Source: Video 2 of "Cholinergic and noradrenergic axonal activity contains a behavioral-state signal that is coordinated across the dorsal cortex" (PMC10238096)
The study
The authors use a two-photon mesoscope to image neuromodulatory axons through a cranial window over the dorsal cortex of awake, head-fixed mice on a running wheel, while recording whisker and face movement, pupil diameter and walking.

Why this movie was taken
It is a control for movement of the tissue in the imaging field. Left panel, labelled GCaMP6s: axons with a calcium sensor (brighter when calcium rises). Right panel, labelled mCherry: axons with a red protein that does not depend on calcium, delivered by a cre-dependent virus into the basal forebrain of ChAT-cre (cholinergic) mice. Both are shown in grey. The panels come from two different animals, each making uninstructed whisker twitches and whisking; the whiskers are not shown. The caption does not say whether the GCaMP6s axons are cholinergic or noradrenergic. Imaging was at about 10-30 Hz, roughly 100-200 µm deep; playback speed is not stated. Scale bar 50 µm.

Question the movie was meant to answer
How does axon brightness behave over time in each panel, and how do the two labels compare?

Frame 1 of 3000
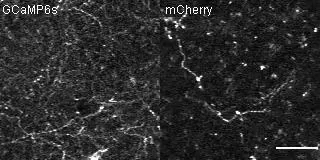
Two sets of neuromodulatory axons run through the superficial cortex of two awake mice. Cholinergic axons arise in the basal forebrain and noradrenergic ones in the locus coeruleus; both branch widely and carry bead-like varicosities, where transmitter release is concentrated. When a spike invades the arbor, voltage-gated channels admit calcium, which drives release and binds GCaMP6s, brightening it. The sensor decays over roughly a second, so it smears bursts into slow transients. From other work, such axons become more active around whisking and arousal. mCherry ignores calcium, so its brightness should change only if the cholinergic axon shifts in or out of the thin focal plane, or bleaches. The comparison therefore tests whether movement alone could mimic activity.

At this instant the GCaMP6s axons are unevenly lit: a few long branches and a short row of varicosities stand out, while other fibres barely rise above background. That could reflect resting calcium, residual activity, sensor amount or depth, which one frame cannot separate. The mCherry axon shows clear beaded stretches that fade at their ends, probably where they leave the plane; the isolated puncta are probably varicosities of fibres crossing it, though some may be autofluorescence. Neither animal's behaviour is visible here.

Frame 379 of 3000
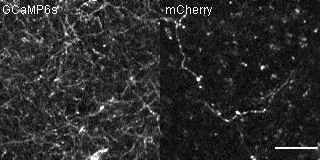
The GCaMP6s axons fired a strong shared volley almost at once, around frame 11, then progressively weaker ones before falling to their quietest between about frames 185 and 245. Calcium probably cleared from the arbors as firing thinned out. Recruitment then climbed in steps, with brief surges around 286, 321 and 361, to the one now fading in, which lights fibres across the field as a dense meshwork. Such shared recruitment would fit a common arousal or whisking drive, but behaviour is not shown.

The long branch that dominated the start now stands out about half as strongly from its surroundings, while its neighbours are brighter. It may have been unusually active at first, so the initial unevenness probably reflected activity in part. The large bright structure at the field's edge and a few varicosities persist through the quiet.

The cholinergic mCherry axon loses about a tenth of its brightness along its whole length in the first 60 frames or so and then holds steady. A loss shared by every stretch suggests early bleaching or settling of the recording rather than local movement. Nothing there resembles a meshwork appearing, although this is another animal.

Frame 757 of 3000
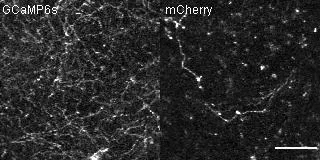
The GCaMP6s axons entered their busiest period so far, with shared calcium surges following one another closely. After surges around frames 426, 456 and 486, three stronger and longer ones came around 566-581, 606-631 and 656-676, with only short partial lulls between the last two. Repeated bursts probably refilled the arbors soon after calcium was pumped out and buffered, as a period of raised arousal could produce. The axons then calmed, with weaker rises, and are now partly refilled again.

The same branches and varicosities return in the same places each time, so largely the same arbors are re-engaged; this weakens my earlier suggestion that different axons contribute to each episode. One long branch stays visible through the lulls and brightens further in the surges, perhaps because it carries more sensor, has higher resting calcium or fires between bursts. The bright structure at the field's edge persists throughout, arguing against loss of focus as the cause of the lulls.

The cholinergic mCherry axon keeps its course and bright varicosities, with changes of only a few per cent along its main stretches. It shows no busy period of its own, though in another animal. The drive behind the shared bursts remains unseen.

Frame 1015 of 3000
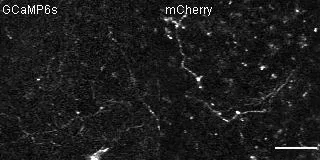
The GCaMP6s axons fired a run of shared volleys that grew weaker and then gave way to quiet. Strong surges came around frames 771, 791-806 and 856, a smaller one around 891 and a weaker one near 971; by now the arbors are almost dark. The declining peaks probably reflect fewer spikes per burst as the busy period waned. Between the closest surges calcium fell to near background within a few frames and was refilled almost at once, so most of the signal does not linger.

The lulls are not identical: in the deepest one, now, even the long branch fades, although beaded stretches and single varicosities remain. Thin fibres that come and go between lulls may carry scattered spikes, and a steady high-calcium branch becomes less certain. Because the long branch dims together with the rest of the field, it probably shares some of their activity.

The cholinergic mCherry axon holds its main course and varicosities, with faint stretches at its margins and part of its upper stretch varying slightly. Movement or noise thus alters weak segments there, without the field-wide surges seen with GCaMP6s.

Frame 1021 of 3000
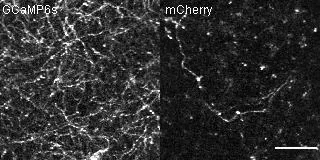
A new volley has recruited the GCaMP6s axons almost at once. From near silence, beaded branches light up across the whole field within six frames, to one of the strongest levels yet. Such an abrupt, shared onset is what near-synchronous spikes would produce: calcium channels open in many arbors together and the sensor fills. A common upstream drive, such as the arousal that accompanies whisking, probably triggers it, but behaviour is not shown.

The fibres and varicosities that stood out in the lull are still there, brighter than before and harder to pick out only because their neighbours now shine too; none clearly dims. The bright structure at the field's edge stays in place and gains slightly. A shift to another focal plane should have dimmed some of what was in focus, so calcium entry explains the volley better.

The cholinergic mCherry axon keeps its course, main varicosities and distal strands to within a few per cent, with one faint stretch weaker than in the lull. It shows no comparable surge, though in another animal.

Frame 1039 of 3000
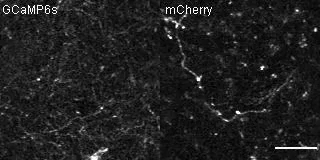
The GCaMP6s axons held the volley briefly and then emptied almost together. The meshwork stayed bright for about the first ten frames, probably because continued spiking or slow sensor unbinding kept the signal up. It then lost half its strength within about five frames and fell close to background as firing presumably stopped and calcium was buffered and pumped out. If movie frames follow one another at the imaging rate, half the signal went in roughly 0.2-0.5 s, fast for GCaMP6s, so the movie may skip frames.

The fade is shared across the field, as expected if one drive ended in all these arbors. A few varicosities stay lit in place and the bright edge structure persists, perhaps because they hold more sensor or are autofluorescent. The long beaded branch seems to emerge as the meshwork fades, but it dims too; it becomes visible mainly because its neighbours lose more.

The cholinergic mCherry axon keeps its course and main varicosities, with changes of only a few per cent along it and no comparable collapse.

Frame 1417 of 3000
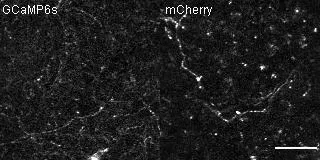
The GCaMP6s axons fired a long series of brief shared volleys, each emptying back toward background. The strongest came around frames 1056, 1101, 1206 and 1356, with weaker ones near 1151, 1171, 1191, 1256 and 1291. Most stayed high for no more than 5-15 frames, so these are short bursts in many arbors together rather than sustained firing. The drive that recruits them probably recurs irregularly, as whisker twitches would, but behaviour is not shown.

The same forked branches and varicosity clusters light up each time, supporting repeated recruitment of largely the same arbors. The long branch and a beaded fibre near it recur in the lulls, so higher resting calcium or sensor content remains possible. The branch also brightens during the volleys; it is hard to trace then because the dense meshwork crosses and surrounds it.

The cholinergic mCherry axon keeps its course and main varicosities, while faint distal segments and a side branch come and go. Movement or noise there changes weak stretches, without field-wide surges.

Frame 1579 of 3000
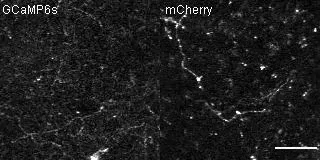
The GCaMP6s axons fired two strong shared volleys, around frames 1466-1476 and 1556-1566, with smaller rises between, and calcium has since fallen to near background. The second volley was nearly as strong as the first, so recruitment did not wane across this interval. Each held for about ten frames and then collapsed, most of its signal gone within about five frames, as expected if many arbors stop firing together.

The same fork and varicosities light up in both and nearly vanish between them. One varicosity beside the fork stays bright throughout and barely gains at either peak; abundant sensor, display saturation or autofluorescence could explain it. Bright autofluorescent bodies that do not follow behaviour have been used as stable references in similar recordings (PMC5105162). The edge structure is as steady, so neither suggests a loss of focus.

The long branch is clear again now, in the quiet, because the meshwork around it is dark.

The cholinergic mCherry axon keeps its course and main varicosities, with only faint segments varying, and shows no surge-like change.

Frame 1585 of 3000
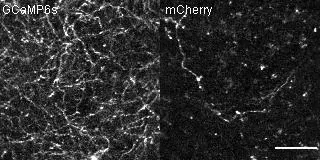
The GCaMP6s axons fired another strong volley, going from near silence to a dense, beaded meshwork within six frames, as abruptly as the earlier sudden onset. Near-synchronous spiking in many arbors, opening their calcium channels together, is the likeliest cause. The fork that was only a faint trace in the lull now shines in place, and the bright varicosities beside it prove to sit on a beaded branch. Calcium has therefore risen in fibres already in view, which a new plane of focus would not readily explain.

The long branch from the lull brightens too, although the crowded meshwork makes it harder to follow. The edge structure keeps its core and tip, and a curved fibre that meets its tip lights up beside it. With nothing from the lull clearly lost, a focal shift of any size is unlikely.

The cholinergic mCherry axon keeps its course, with its lower stretch and several puncta dimming by less than a tenth. Small movement or noise could do this; it is not a surge, though in another animal.

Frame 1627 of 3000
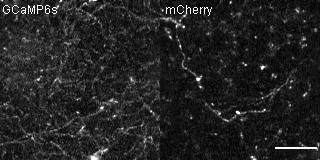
The GCaMP6s axons kept their shared volley going for about 30 frames, the longest bright hold since the busy period before frame 700, before it dropped. The signal dipped and recovered twice on the way, around frames 1601 and 1611, so fresh bursts probably refilled the arbors before calcium could be pumped out. Around 1616-1621 it fell by half within about five frames, and a dim meshwork still remains now, perhaps from some continued spiking or calcium not yet cleared.

The fork tracks this sequence in place: it stays bright through the hold, drops with the rest, and is still weakly lit. The steady varicosity beside it and the edge structure change little over the same frames, which favours calcium over a change of focus. The long branch becomes easier to trace as its neighbours dim, although it dims as well.

The cholinergic mCherry axon keeps its course and main varicosities. Its lower stretch and puncta dim by about a tenth or more around frame 1596 and recover within five frames, probably from brief movement or noise. This happens while nothing there surges, though in another animal.

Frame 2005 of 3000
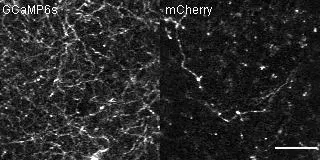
The GCaMP6s axons fired repeated shared volleys across this interval and have just fired another. Strong ones came around frames 1731, 1771, 1851, 1911 and 1936, after a weaker one near 1651, and each fell back toward background before the next. Because the arbors emptied in between, each peak probably reports a fresh burst rather than calcium piling up. Unequal peaks would fit different spike numbers per burst, a few spikes admitting some calcium and a denser burst filling the same fibres further.

The fork fits this, nearly vanishing in the lulls, glowing moderately in the weak rises and now standing out as part of a branched, beaded network. The long branch brightens with the volleys as well, though crowding hides its course. The edge structure stays in place and the steady varicosity beside the fork again barely changes, so neither follows the firing or shows a change of focus.

The cholinergic mCherry axon keeps its course, varicosities and distal strands to within a few per cent, with no counterpart to any of these volleys, though in another animal.

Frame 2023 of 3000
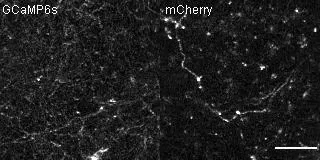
The GCaMP6s axons emptied together soon after the volley, with no bright hold like that of the long one after frame 1585, probably because firing stopped promptly and calcium was buffered and pumped out. The meshwork loses more than a third of its strength within about five frames, more than half within ten, and then drifts down to a faint residue. At the stated imaging rate the first ten frames would last 0.3-1 s, brisk for this sensor, so the movie may skip frames.

The fork dims in place, recognisable at first and then faint, which favours calcium clearance. The long branch re-emerges because its neighbours fade faster than it does. The edge structure changes little and the steady varicosity beside the fork persists, so the plane probably held through the decline.

The cholinergic mCherry axon keeps its course and main varicosities and varies by about a twentieth along its length, with no counterpart to the GCaMP6s collapse, though in another animal.

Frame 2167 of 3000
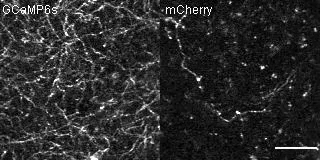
The GCaMP6s axons fired several moderate shared bursts and now a strong volley. The moderate ones came around frames 2041, 2071, 2086 and 2116, each reaching little over half to two-thirds of the present level, and calcium fell back between most of them. The strong volley built up over about 20 frames, slower than the sudden onsets seen before. Firing therefore probably accelerated across many arbors, or successive bursts added up faster than calcium could be cleared.

The same beaded branches brighten weakly in the moderate bursts and fully now, which supports graded recruitment of largely the same arbors. A short piece of the fork stays visible in the lulls, perhaps from residual calcium. The tip of the edge structure looks weaker now than in the preceding lull, while its core does not, so a slight shift in that corner is possible; the long branch stays in place but is crowded by lit neighbours.

The cholinergic mCherry axon keeps its course and main varicosities. Part of its lower stretch dims by less than a tenth, with no surge, though in another animal.

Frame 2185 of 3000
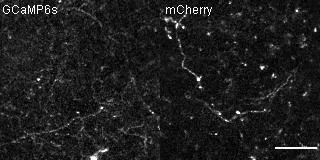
The GCaMP6s axons lost their shared calcium signal over about 20 frames, most likely because the burst ended and calcium was buffered and pumped out. The meshwork is still bright five frames in, about three-quarters as strong after ten, half after fifteen, and near background by now. At the stated imaging rate, halving would take roughly 0.5-1.5 s, plausible for this slow sensor. The decline is more gradual than after several earlier volleys, so some firing may have continued as it fell.

The arbor does not appear to fade evenly: many thin branches blur into background while the fork and a short segment above it remain recognisable, then these nearly vanish in place. Brighter stretches probably started with more calcium or sensor. The steady varicosity beside the fork becomes clearer only because its network dims, and the long branch re-emerges in the same way. The tip of the edge structure recovers, so a slight shift there may have reversed.

The cholinergic mCherry axon keeps its course and main varicosities, with changes of a few per cent and no counterpart to the collapse, though in another animal.

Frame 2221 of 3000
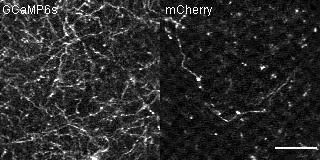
The GCaMP6s axons stayed near silence for about 30 frames, then fired another strong shared volley, filling a dense beaded meshwork within the last six. Near-synchronous spikes opening calcium channels across many arbors are the likeliest cause. The volley comes only 54 frames after the previous strong one was seen, so the arbors can be strongly re-engaged soon after calcium clears.

The fork almost vanishes early in the lull and regains a faint, longer trace before the field lights up, and the rest of the meshwork rises slightly with it. A few early spikes shared by these arbors could explain this. In the volley the fork brightens in place, the long branch stays traceable among its lit neighbours, and the core of the edge structure and the steady varicosity hardly change. Calcium entry in fibres already in focus explains this better than a change of plane.

The cholinergic mCherry axon keeps its course and main varicosities through the lull and the volley. Only its upper stretch is slightly dimmer now, by about a twentieth, while its upper cluster and distal strands hold, though in another animal.

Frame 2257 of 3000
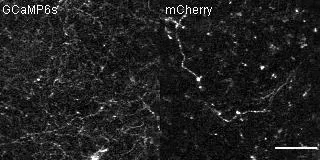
The GCaMP6s axons lost about a third of their strong volley within five frames, then kept re-firing instead of emptying. The meshwork rebounded around frame 2236, sank by half, rose again around 2251 and is falling now; even its low points stay above the level of a true lull. A series of closely spaced bursts probably refilled many of the same arbors before calcium could be fully cleared, each adding less than the last.

The fork and the beaded branches around it follow each rebound in place while the edge structure stays clear and the steady varicosity beside the fork barely changes, so calcium entry explains them better than a focal shift. Each fall takes only five to ten frames, which would be fast for GCaMP6s at the stated imaging rate, so the movie may skip frames.

The cholinergic mCherry axon keeps its course, main varicosities and distal strands to within a few per cent, apart from a brief dip of about a tenth in part of its lower stretch. It shows no counterpart to the volley or its rebounds, though in another animal.

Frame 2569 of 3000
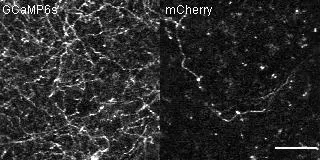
The GCaMP6s axons fired several strong shared volleys in this interval, then rested, and are now in another. After a volley around frame 2266, a smaller one came near 2351 and strong ones near 2381 and 2406, each fading within 5-15 frames. A relatively quiet stretch followed until about 2530, when only weak rises appeared and calcium was probably near rest. Firing then resumed with a strong surge around 2551, and the present volley follows it closely. Strong recruitment right after the rest suggests the arbors do not need recent activity to respond fully.

The fork and the branch above it nearly vanish in the quiet and brighten in place now. The edge structure keeps its core and tip, and the steady varicosity beside the fork hardly changes, so a change of plane is unlikely to have produced the meshwork.

The cholinergic mCherry axon keeps its course and main varicosities; around this volley its upper cluster, upper stretch and distal strands stay within a few per cent of their usual brightness. It shows no counterpart to any of these volleys, though in another animal.

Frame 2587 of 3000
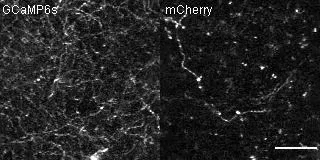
The GCaMP6s axons held their shared volley for about six frames, lost half of it within the next six, then partly recovered and remain dimly lit. Firing probably slackened and calcium was buffered and pumped out, and a few further spikes may have refilled many of the same arbors. The fork shows the sequence in place, dimming at the dip and brightening again with the rebound.

The edge structure and the steady varicosity beside the fork stay bright through the dip, arguing against a general loss of focus or light as its cause. Movement could still have exaggerated it slightly, but a renewed burst explains the recovery more simply.

The cholinergic mCherry axon keeps its course; at the moment of the rebound its upper cluster and upper stretch brighten by about a tenth while part of its lower stretch is about a tenth dim. Opposite changes along one axon are what a small tilt or shift through focus would give. Movement thus redistributes its signal without a matching collapse and rebound, though in another animal.

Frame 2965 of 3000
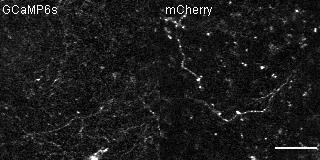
The GCaMP6s axons fired several more strong shared volleys before calming. A volley around frames 2626-2636 was as strong as almost any in the movie; others came near 2711, 2731 and 2771, and an isolated one near 2936, with calcium falling toward background between them. After about frame 2820 the arbors were mostly quiet apart from weak rises and that last volley, so bursts have become rarer.

The fork and the beaded branches above it brighten in place with each volley and fade to a trace or vanish in the lulls. The edge structure stays in place and the long branch remains traceable in the volleys, so the dense meshwork lights up without a visible change of plane, which favours calcium entry.

The cholinergic mCherry axon keeps its course and main varicosities. Its upper cluster has become about a tenth dimmer while its distal strands hold, so slow bleaching or drift is modest and uneven. Its persistence argues against severe bleaching; it shows no GCaMP6s-like surges, though in another animal.

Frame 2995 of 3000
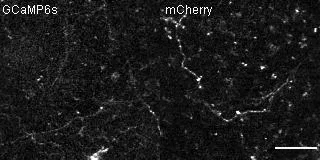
The GCaMP6s axons end the movie in a quiet state, with no shared volley, so calcium in most arbors probably sits near rest with only sparse firing. Faint rises still come around frames 2971, 2981 and 2991, each reaching only about a third of a strong surge, and they appear across the whole field together. Even weak firing therefore seems to be shared. The long branch follows the same rhythm: its thin shaft nearly disappears in the two deepest dips and returns with the rises, while varicosities along and beside it stay bright and the edge structure stays large. A few spikes in that axon together with the rest could do this; its near loss in the dips argues against steadily high calcium as the reason it persists.

The cholinergic mCherry axon keeps its course and varicosities, with small changes along its fainter parts. Across the movie its brightness never shows repeated field-wide surges, which supports calcium as the main cause of those in GCaMP6s, within the limits of comparing two animals.

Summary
Neuromodulatory neurons send long, branching axons into cortex, with transmitter release concentrated at varicosities. Spikes admit calcium, which drives release and brightens GCaMP6s; buffering and extrusion then dim it. mCherry reports only where the axon lies relative to focus and how much label it holds.

The GCaMP6s axons alternated between near silence and shared surges that lit a dense, beaded meshwork. More than fifty clear surges occurred, typically about 45 frames apart but irregularly: they were sparse before frame 280, crowded and sustained at 561-676, repeated through 2771, and rare after 2820. Strong surges usually rose within about five frames (1016-1021, 1581-1586) and lost half their signal in 5-15; a few held longer (1586-1616). All parts of the field rose together and the same branches returned, so spiking probably recruited largely the same arbors each time, perhaps through arousal or whisking, though behaviour is not shown. The axons ended quiet at 2995.

The cholinergic mCherry axon lost about a tenth of its brightness in the first 60 frames, then held its course and varicosities with only small changes.

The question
The GCaMP6s axons brighten and empty together, repeatedly and across the field: compare 1016 and 2996 (quiet) with 1021 and 2571 (surging). After its initial drop the mCherry axon as a whole varies by only about 5%, while the GCaMP6s meshwork varies about sixfold. Single mCherry stretches vary more, sometimes in opposite directions (2586), but never surge. Tissue movement in that animal therefore did not mimic the GCaMP6s transients. Within the GCaMP6s field, lit branches brighten in place, no structure seen in the lulls is consistently lost in the surges, and the edge structure and a steady varicosity barely follow, all of which favours calcium.

The movie answers clearly how the two labels differ, but only partly whether movement contributes to the GCaMP6s signal. The animals differ, labelled axons are far sparser in the mCherry field, and movements are not shown. Both fields are so steady sideways that the images were probably aligned beforehand, which leaves only shifts in depth to be judged. The steady bodies are also close to display saturation, which could hide small changes.

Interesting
1. Surges differ in strength yet light the same pattern (moderate 2086 and 2116, strong 2166). Recruitment may be graded by spike number within shared arbors rather than by adding axons. Moderately sure; test by tracing single axons against a co-expressed red protein, with spike recordings for calibration.

2. The edge structure and one varicosity beside the fork stay nearly constant while their neighbours surge. They may be autofluorescent; such bodies have served as controls for movement in similar recordings (PMC5105162). Fairly sure they are steady, unsure what they are; test with a second emission channel and simultaneous behavioural video.

3. One long branch recurs in lulls, unlike most fibres. It brightens in the surges too, and fades with the weak shared dips at 2976 and 2986, but gains about twofold from lull to surge where the fork gains about fivefold. It may hold more sensor or fire more between bursts. Low confidence, since crowding and depth could contribute; test with fast volumetric imaging and a calcium-independent label in that axon.

